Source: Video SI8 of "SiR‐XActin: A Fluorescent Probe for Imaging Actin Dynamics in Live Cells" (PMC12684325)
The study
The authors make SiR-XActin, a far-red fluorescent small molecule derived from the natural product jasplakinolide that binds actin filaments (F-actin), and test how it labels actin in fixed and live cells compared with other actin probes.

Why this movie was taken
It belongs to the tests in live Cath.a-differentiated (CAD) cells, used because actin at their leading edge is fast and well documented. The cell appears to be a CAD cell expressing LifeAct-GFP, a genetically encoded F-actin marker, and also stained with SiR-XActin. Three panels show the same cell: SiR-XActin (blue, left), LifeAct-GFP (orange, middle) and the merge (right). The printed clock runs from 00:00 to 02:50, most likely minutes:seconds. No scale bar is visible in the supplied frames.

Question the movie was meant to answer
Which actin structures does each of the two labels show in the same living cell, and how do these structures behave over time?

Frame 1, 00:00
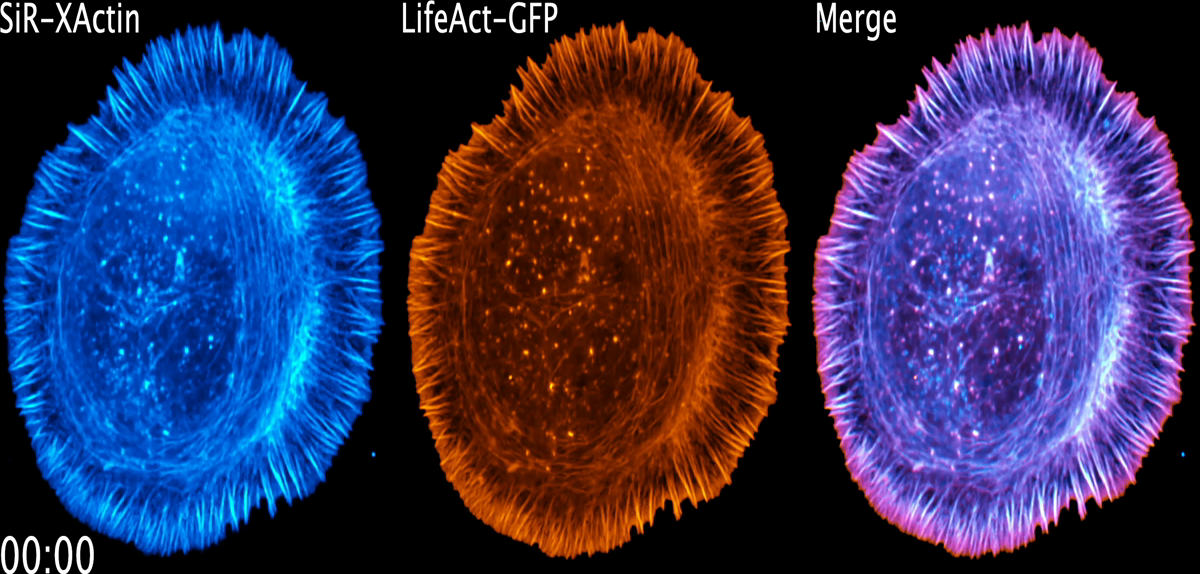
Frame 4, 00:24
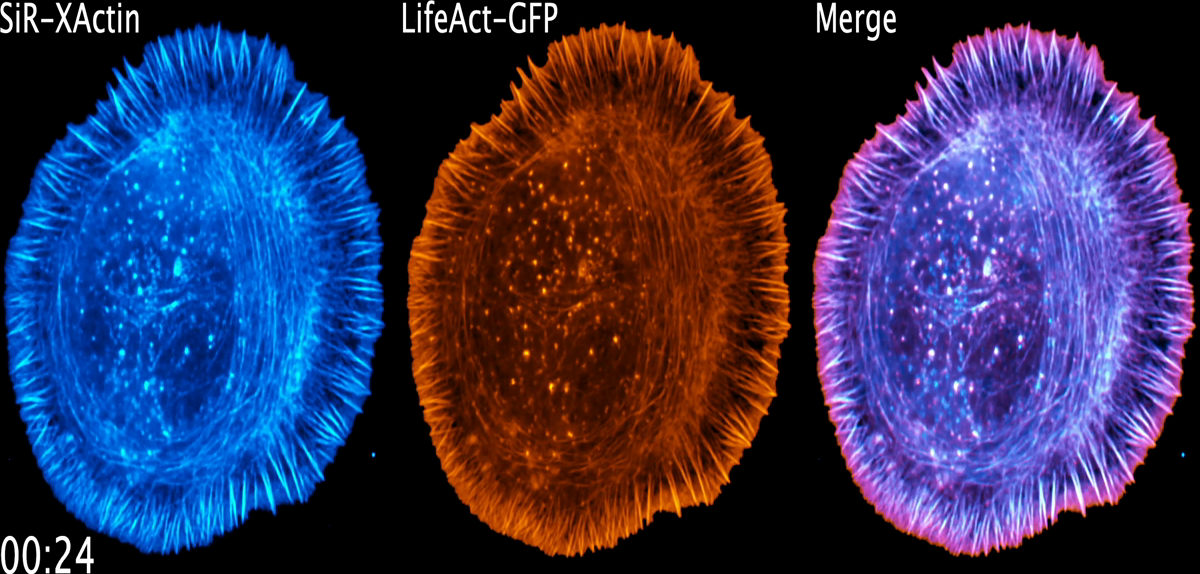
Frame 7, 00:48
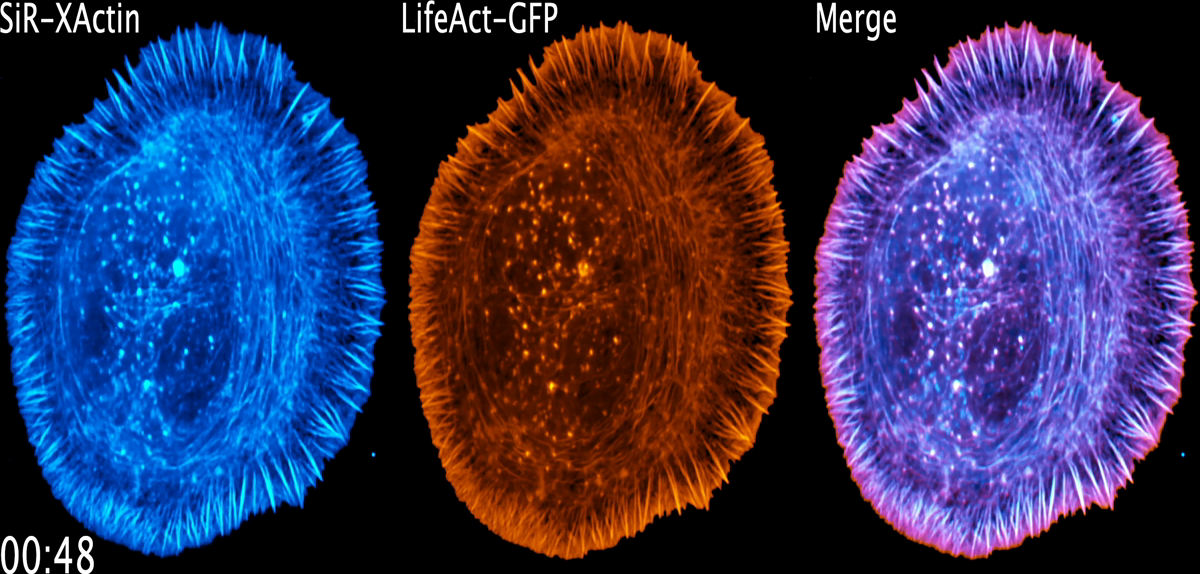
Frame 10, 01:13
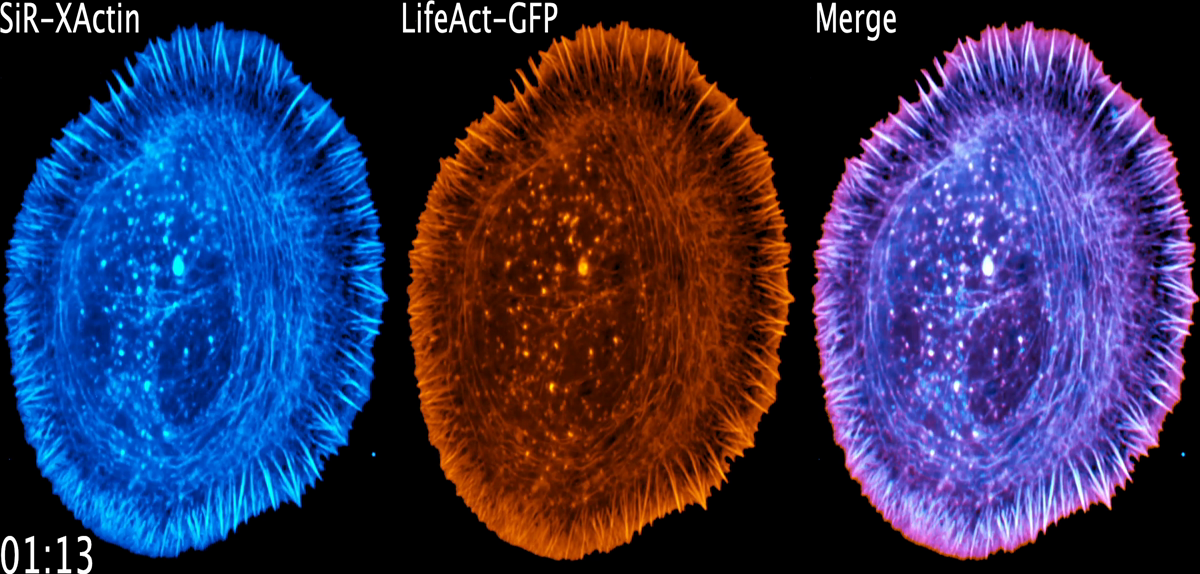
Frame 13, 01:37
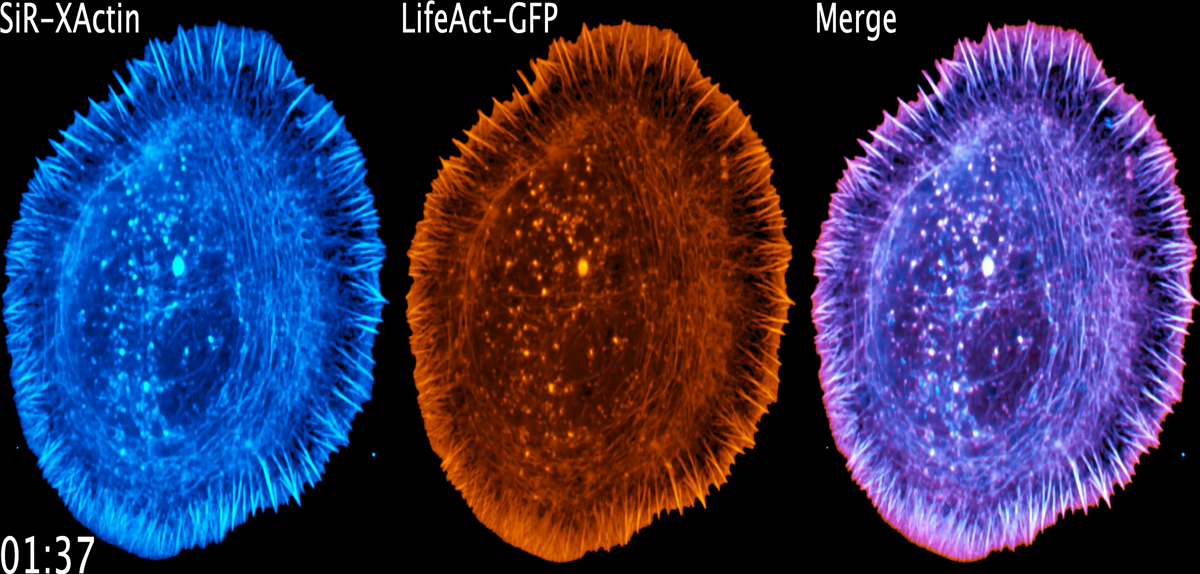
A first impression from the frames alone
The LifeAct-to-SiR-XActin ratio may act as a filament-age clock, and the LifeAct-only rim seems to pale as flow slows. In the frames, LifeAct-GFP dominates the outermost rim and SiR-XActin is relatively stronger farther in. In the first frames LifeAct also leaves the dense base band sooner than SiR-XActin. LifeAct leading in both gain and loss fits fast exchange for LifeAct and slow binding and release for the dye. If so, the width of the LifeAct-rich rim should equal flow speed times dye-binding delay, so it should narrow as flow falls. The rim and tips do look paler and more double-labelled in late merge frames, but this is a visual impression. If it holds, the two-colour pair would map filament age in a live cell.

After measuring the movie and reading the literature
Dye lags LifeAct less as flow slows
In the one cell filmed with both labels, the actin dye is under-represented at the outermost edge, and this dye-poor rim narrowed in all 8 of 8 edge sectors as inward actin flow slowed; slow dye binding would predict this but was not tested, and the colour ratio is not shown to be a clock of filament age.

In a spread CAD cell, actin is built at the rim and flows inward, so distance from the edge is roughly filament age. The first reader proposed that fast-exchanging LifeAct marks new filaments at once, SiR-XActin fills in later, and the LifeAct-only rim should narrow as flow slows. The decisive tests (changing flow experimentally, dye FRAP, a neutral actin label, bead registration, a second cell) cannot be done here, so the cause stays inferred.

Part of the rim is optical. Interior puncta show the LifeAct image 0.4-0.5% larger than the SiR image; correction removes 28-60% of the raw half-rise lag in frame 1. This mismatch is constant in time, so it cannot make the rim fade.

What is seen after correction: in 8 of 8 sectors of this one cell, the SiR lag and the inward flow both fall. The mean 80% lag goes from 2.44 to 0.56 pixels, and the SiR plateau moves from about 0.59 to 0.27 micrometre from the edge while LifeAct hardly moves (scale inferred). Flow falls from about 34 to 10 nm/s. Lag follows flow overall (rho 0.73-0.83) and less strongly with the shared trend removed (0.47-0.62). The sector-by-sector change in lag does not significantly follow the change in flow (p 0.16-0.18). The narrowing survives every registration tried, and blur gives no time change. It occurs in bundles and veils. LifeAct also leaves the one early base band sooner, about 24 against 34 s, without comparable bleaching.

Is it an age clock? Near the edge, age explains 80% of ratio variance against 47% for distance. Against it: the ratio at fixed age drifts, cell-wide flow does better than local flow, shuffled sectors still give 72%, a distance-by-frame table gives 90%, the time constant changes from 40 to 159 s, and farther in age has no advantage. A flow-dependent lag is supported; a clock is not. A cell-wide change in filament state or architecture could give a similar pattern.

Fig 5e shows the orange rim without comment; Fig 5 plots no lag or ratio. Minutes-scale dye washout in Fig 2 fits slow exchange. The principle is known: the DARPin study links probe position to exchange and flow, and arresting actin sends a slow probe to the edge. An earlier convection paper could not be opened. What is left as new is graded, spontaneous slowing followed with two probes in one cell.

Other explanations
1. Channel magnification or offset: real, 28-60% of the raw half-rise lag in frame 1, but constant in time; narrowing survives 4 of 4 registrations. About 5% as whole cause of the narrowing.
2. Wider far-red blur: shifts too small for the early rim and equal early and late. About 2%.
3. Sequential exposures: fringe features show extra LifeAct-outward displacement early, about 0.4-0.5 raw px, about 1 s of flow, less later. Exposure order is not known, so this could be delay or kinetic lag. It should not move the SiR plateau by 5 px at a nearly stationary edge (inference). About 3%; may contribute to lag50.
4. Network architecture or filament state (nucleotide, cofilin, dye preference, LifeAct excluded from dye-bound filaments) changing with flow or simply with time: about 25%, possibly alongside kinetics. Narrowing occurs in both bundles (lag80 2.37 to 0.07 px) and veil (1.93 to 0.70 px), which argues against bundling alone, but state is untested. The strong shared time trend keeps a cell-wide change unrelated to flow open. PMC7688639 states LifeAct does not bind cofilin-decorated or jasplakinolide-stabilised actin.
5. Unbound LifeAct-GFP in the rim: could add to the rim, but does not predict the SiR plateau moving outward.
6. Per-frame denoising, deconvolution and unknown lookup table: ordering survives gamma tests; absolute ratios cannot be trusted.

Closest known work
Nearest opened: PMC10976963 (passages read; DARPin actin labels, ACS Nano 2024). Same: probe position depends on binding kinetics and retrograde flow; SiR-actin is largely excluded from live lamellipodia; drug arrest of actin sends a slow DARPin to the edge within seconds (n=21 cells); LifeAct t1/2 0.47 s. Left as new: a graded, spontaneous slowing, rim width compared with local flow in one two-label cell, and SiR-XActin as the slow probe.
PMC7688639 (passages read): actin-binding domains biased front or rear by filament conformation; supports rival 4; different probes.
PMC6342703 (Yamashiro 2019, convection-induced biased distribution of actin probes): not open; known only through its citation in PMC10976963, and likely the theory for this effect, so remaining novelty may be smaller still.
PMC4914014 (comparison of live actin probes, 2014): not open, known by citation.
PMC11101845 (title and opening only): MISP prefers aged F-actin; related, different system.

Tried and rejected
Raw rim width as a measure: contaminated by channel magnification. Single exponential age clock over 2-40 px: rejected, tau changes about four-fold. Blur and bleaching as sole causes: rejected. Repeat in other movies: not possible. The 0-degree kymograph strip was blank (cropped across the index wrap) and not used. Dye on/off rates: not attempted, because intensities are display-scaled, denoised and deconvolved and free dye after washout is unknown.

